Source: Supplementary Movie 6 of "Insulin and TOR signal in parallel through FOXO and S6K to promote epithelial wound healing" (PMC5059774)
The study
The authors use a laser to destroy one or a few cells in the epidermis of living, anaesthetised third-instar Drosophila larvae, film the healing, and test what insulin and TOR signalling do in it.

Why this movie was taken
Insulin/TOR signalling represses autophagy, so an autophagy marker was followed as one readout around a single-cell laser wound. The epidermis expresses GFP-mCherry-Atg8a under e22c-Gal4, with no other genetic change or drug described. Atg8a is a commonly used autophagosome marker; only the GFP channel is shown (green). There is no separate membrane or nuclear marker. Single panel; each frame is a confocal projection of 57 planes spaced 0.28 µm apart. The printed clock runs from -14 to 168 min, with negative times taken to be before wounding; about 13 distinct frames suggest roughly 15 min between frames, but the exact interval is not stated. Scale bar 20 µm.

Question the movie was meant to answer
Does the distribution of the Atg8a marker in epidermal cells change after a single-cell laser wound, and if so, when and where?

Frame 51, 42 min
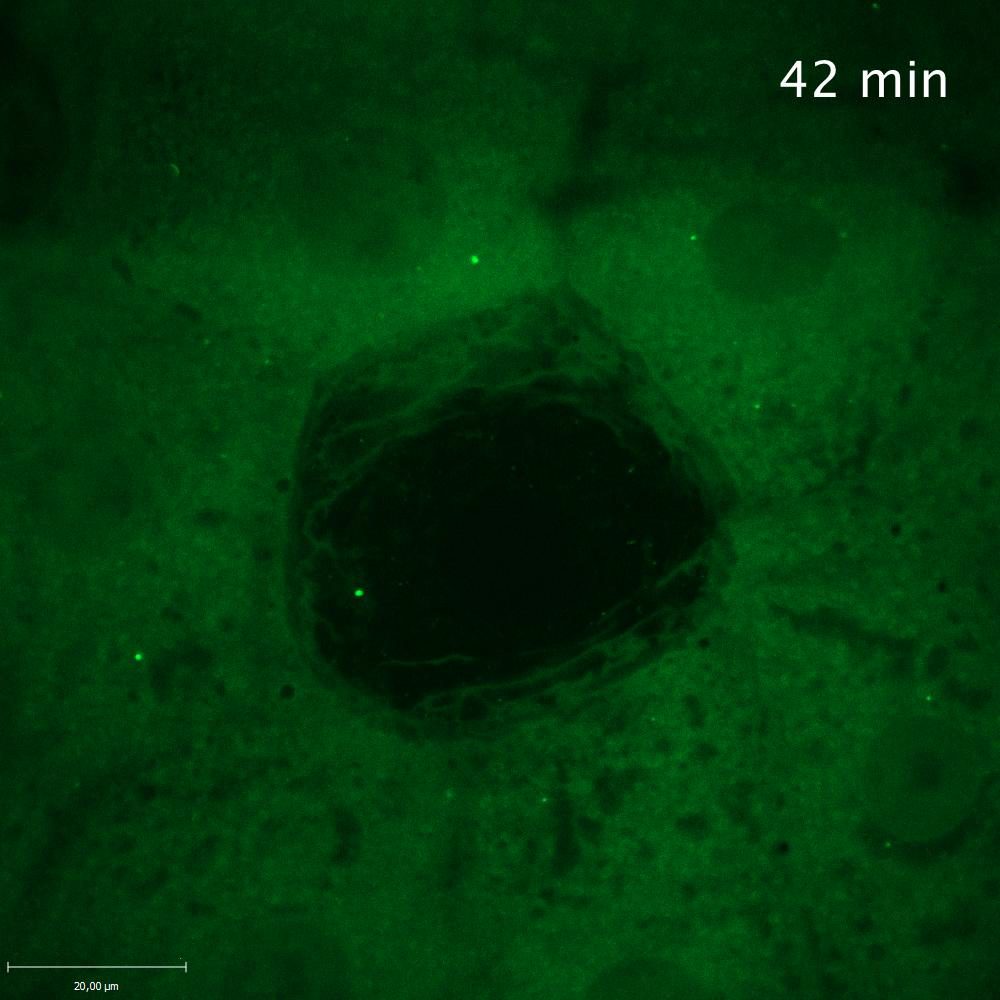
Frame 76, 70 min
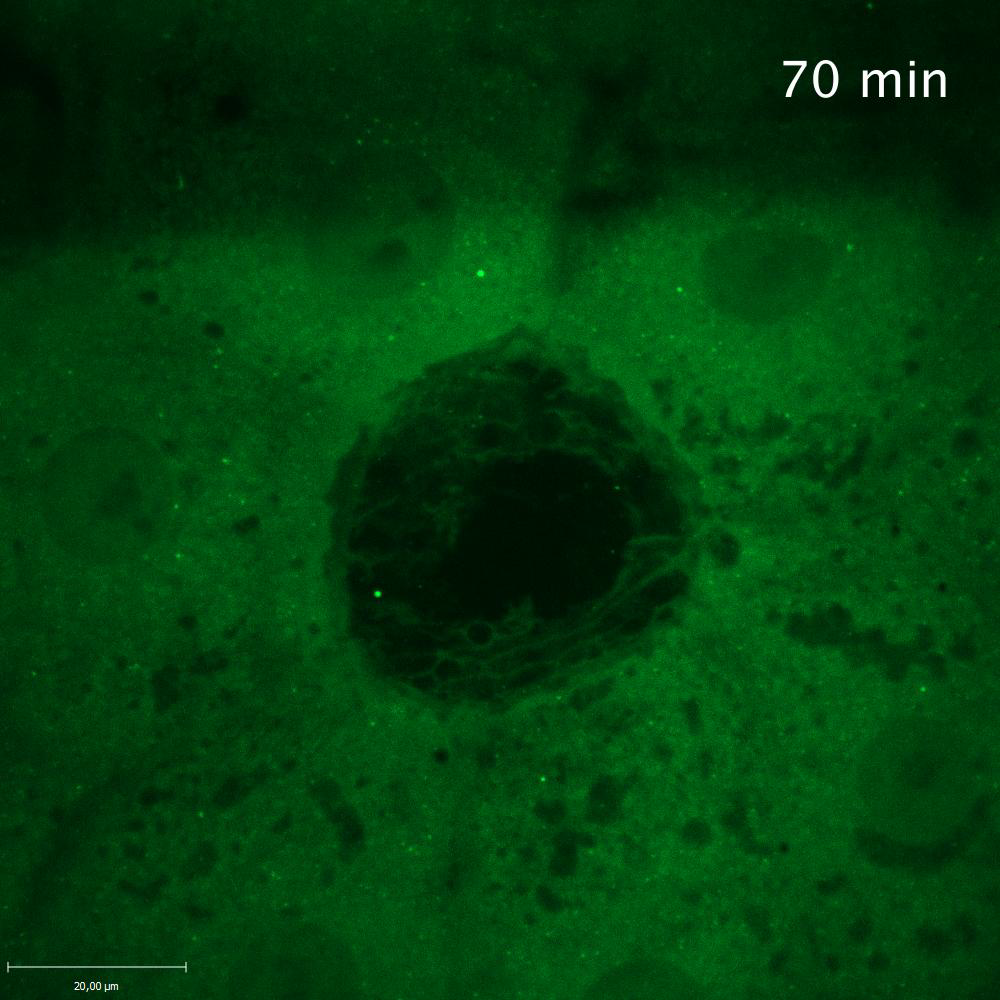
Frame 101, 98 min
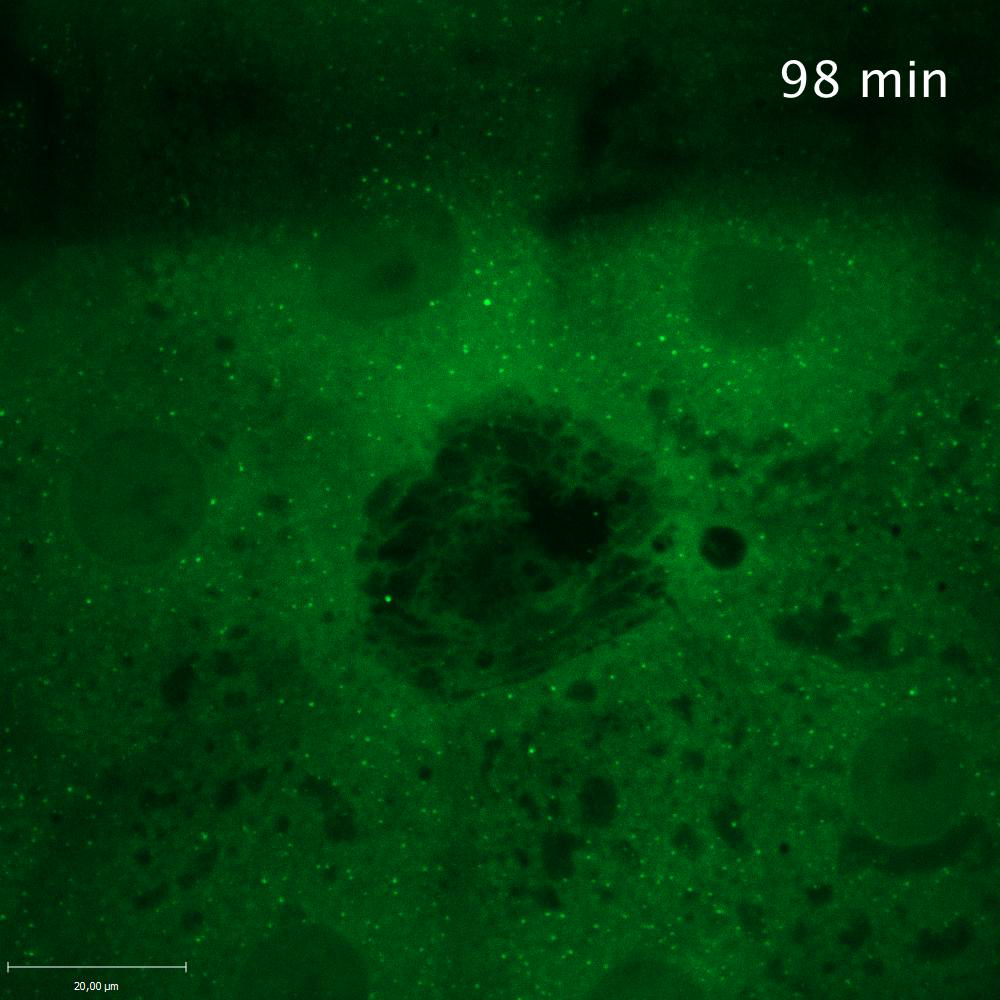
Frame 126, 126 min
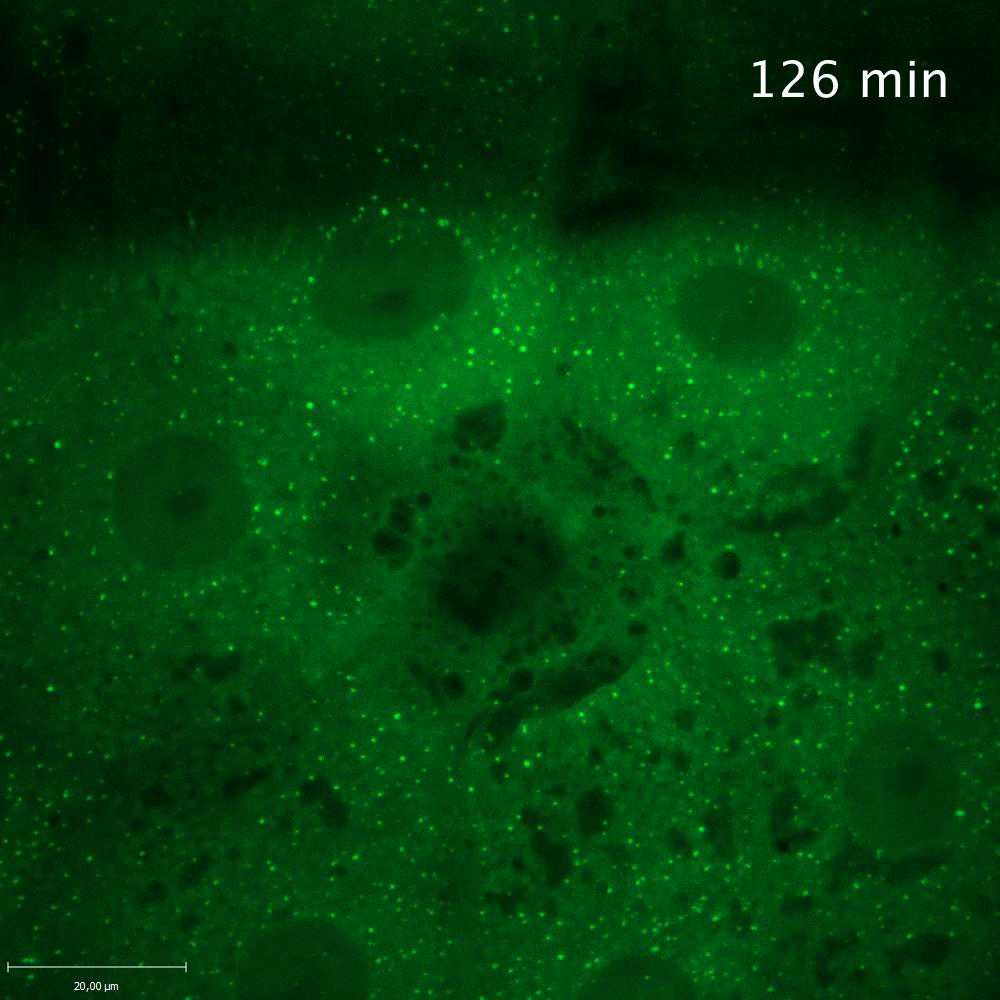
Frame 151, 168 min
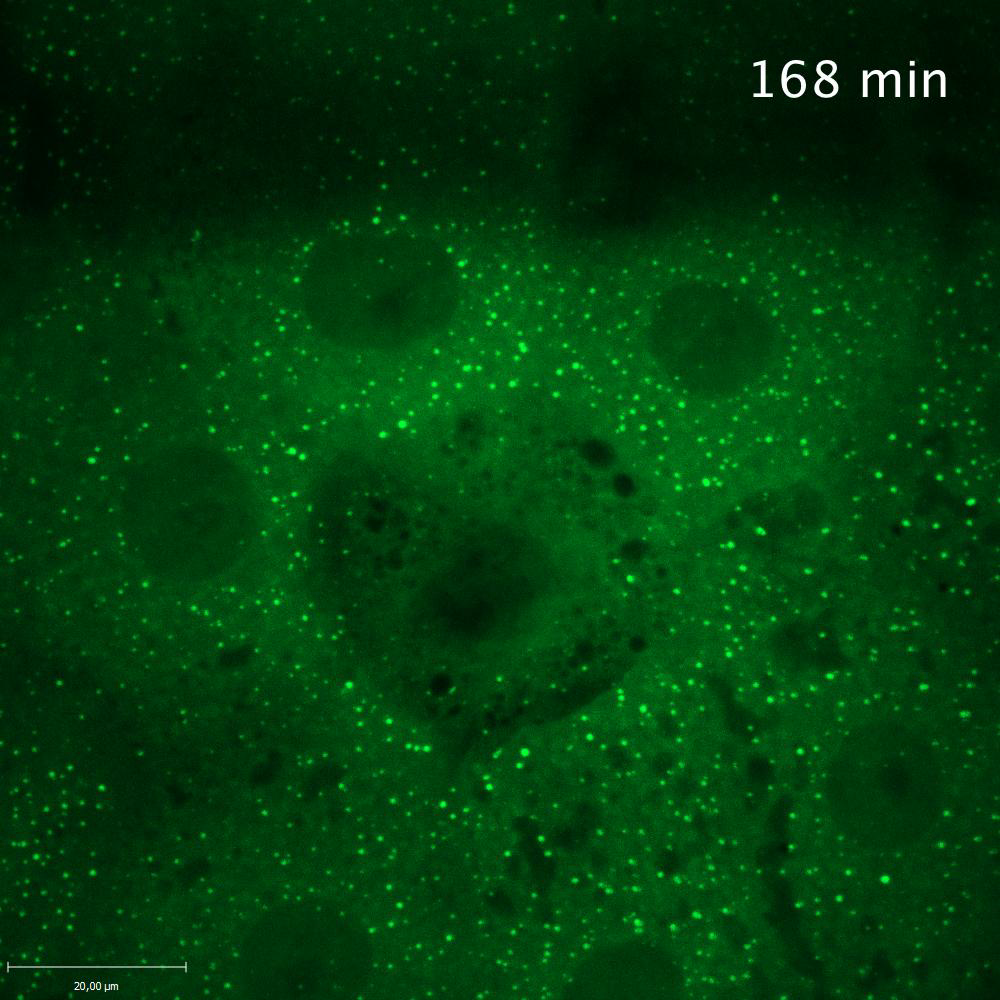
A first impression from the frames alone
The brightest puncta gather around a former cell border that becomes hard to trace. Frames: a dim border between these neighbours reaches the wound corner at 14–42 min. By 112–168 min the cytoplasm there looks continuous next to the wound, and some of the densest, brightest puncta lie across that area. Established: autophagy genes have been reported to be required for syncytium formation around laser wounds in this epidermis. Inference: autophagosomes could take part in removing the lateral membrane, or could mix after fusion. Overlapping cells, focus and the locally bright cytoplasm could produce the same appearance.

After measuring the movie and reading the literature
Bright autophagy dots beside a fading cell border
In one healing laser wound in a fly larva, a faint line between two skin cells fades while bright autophagy dots appear nearby, but the dots are no denser on that line than the locally bright cytoplasm would predict, and the movie has no membrane marker, so it cannot show whether the cells fused or that autophagy removed the border.

What cannot be tested comes first. This is one wound and one pair of cells, filmed with a cytoplasmic autophagy marker. Membrane continuity, mixing between the cells, cell thickness and the need for autophagy are all untested here.

The reader noticed a dim line between the two cells above the wound becoming hard to trace, with bright Atg8a puncta across the area. The fading is real. The gap is 17-28% deep to 84 min, 9% at 98 min and gone by 154 min. A brightness step remains in its place. It exceeds any step inside the cells in 7 of 7 images from 70 to 168 min, but shrinks from 1.35 to 1.09 and is marginal at the end; a cruder version failed from 126 min. Injected steps are recovered, so the shrinkage is not caused by puncta masking. A remaining step suggests that the two cells still differed when the line was first lost; its shrinkage would also fit slow mixing or increasing overlap. Broad brightness does not even out (1.03 to 1.20), though thickness affects this too. The bottom border, also at a wound corner, is lost by 84 min, and a lower-left one fades less securely. Fading is therefore not peculiar to this pair, but fusion at several borders is not excluded.

The link to puncta fails. Against 1,500 cytoplasm windows the border line is ordinary in puncta number at 112, 126 and 154 min, and high only at 168 min (0.016, uncorrected). Divided by local brightness it is ordinary at all four times (0.16-0.59). The conspicuous cluster lies left of the line, inside one cell; most of its excess follows the bright cytoplasm, though some remains at 154 min (0.003-0.03). Local brightness stands in for thickness, so this approximates the reader's own refuting condition.

In Movie 3, borders at wound corners can be followed, some faintly, to about 130-141 min; Fig. 1 shows the same at 118 and 147 min, with patchy DE-Cad at the wound. These are other larvae and other markers, and do not reach 168 min.

The source paper reports the puncta and shows this movie in Fig. 3a, with an unwounded control in Supplementary Fig. 5; nothing seen concerns this border. Fusion of wound-edge cells in this epidermis is established (PMC479041), and an autophagy requirement is cited in PMC13597085. The idea is sound but known; this movie adds no evidence for it. Overlap of advancing cells in a projection, plus tissue-wide autophagosomes, is the likeliest account (about 70%) and is inferred. Fusion (about 25%) needs a membrane marker with photoactivated GFP.

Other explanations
1. The two neighbours fuse during or after the fading (about 25%). For: larval wound-edge cells fuse from 1 h and nearly always by 4 h after puncture wounds (PMC479041); the step shrinks; other wound-corner borders also fade. Against: broad brightness does not even out; a step remains after the gap has closed, whereas in pupal wounds GFP mixing precedes border breakdown (11 of 11 cases, PMC13597085); corner borders persist in Movie 3, though in other larvae.
2. Autophagosomes gather on this membrane and remove it (about 5%). For: autophagy genes are reported to be required for wound syncytia; count high at 168 min. Against: no enrichment at 112-154 min; main cluster off the line; the gap is already 9% or less at 98 min, when border puncta count is at the median.
3. Focus change or bleaching alone. Median brightness stays 58-67 and nuclei stay sharp, so insufficient alone; a shifted focal range may contribute and was not measured.

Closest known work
PMC479041, Galko and Krasnow 2004 (opened, nearest): radial lateral membranes of larval wound-edge cells break down from 1 h, with scattered Fasciclin III puncta. Same tissue and event; puncture wounds, fixed membrane stains, no Atg8a.
PMC13597085, eLife (opened): pupal wounds; GFP mixing precedes border breakdown; Atg1 knockdown reduces fusion. It cites Kakanj et al. 2022, EMBO J, 'Autophagy-mediated plasma membrane removal promotes the formation of epithelial syncytia', for the larval requirement. Kakanj 2022 is probably the direct precedent but was not found and not opened.
PMC6352908, review (opened): wound-induced fusion in larvae.
PMC5059774 (source): puncta, no border claim.
Left as new: nothing established; only an unmarked border fading in one Atg8a movie.

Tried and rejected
Nuclear GFP as a mixing readout: automated positions wandered and the ratio jumped between 0.71 and 1.08, not used. First step test included nuclear edges; replaced by a check, and both results are reported. Fixed-line groove for the top border drifted after 56 min and the right border was lost; a check used instead. A re-placed lower-left line missed the groove, so gives no matched null. Nine literature searches did not reach the EMBO J paper.

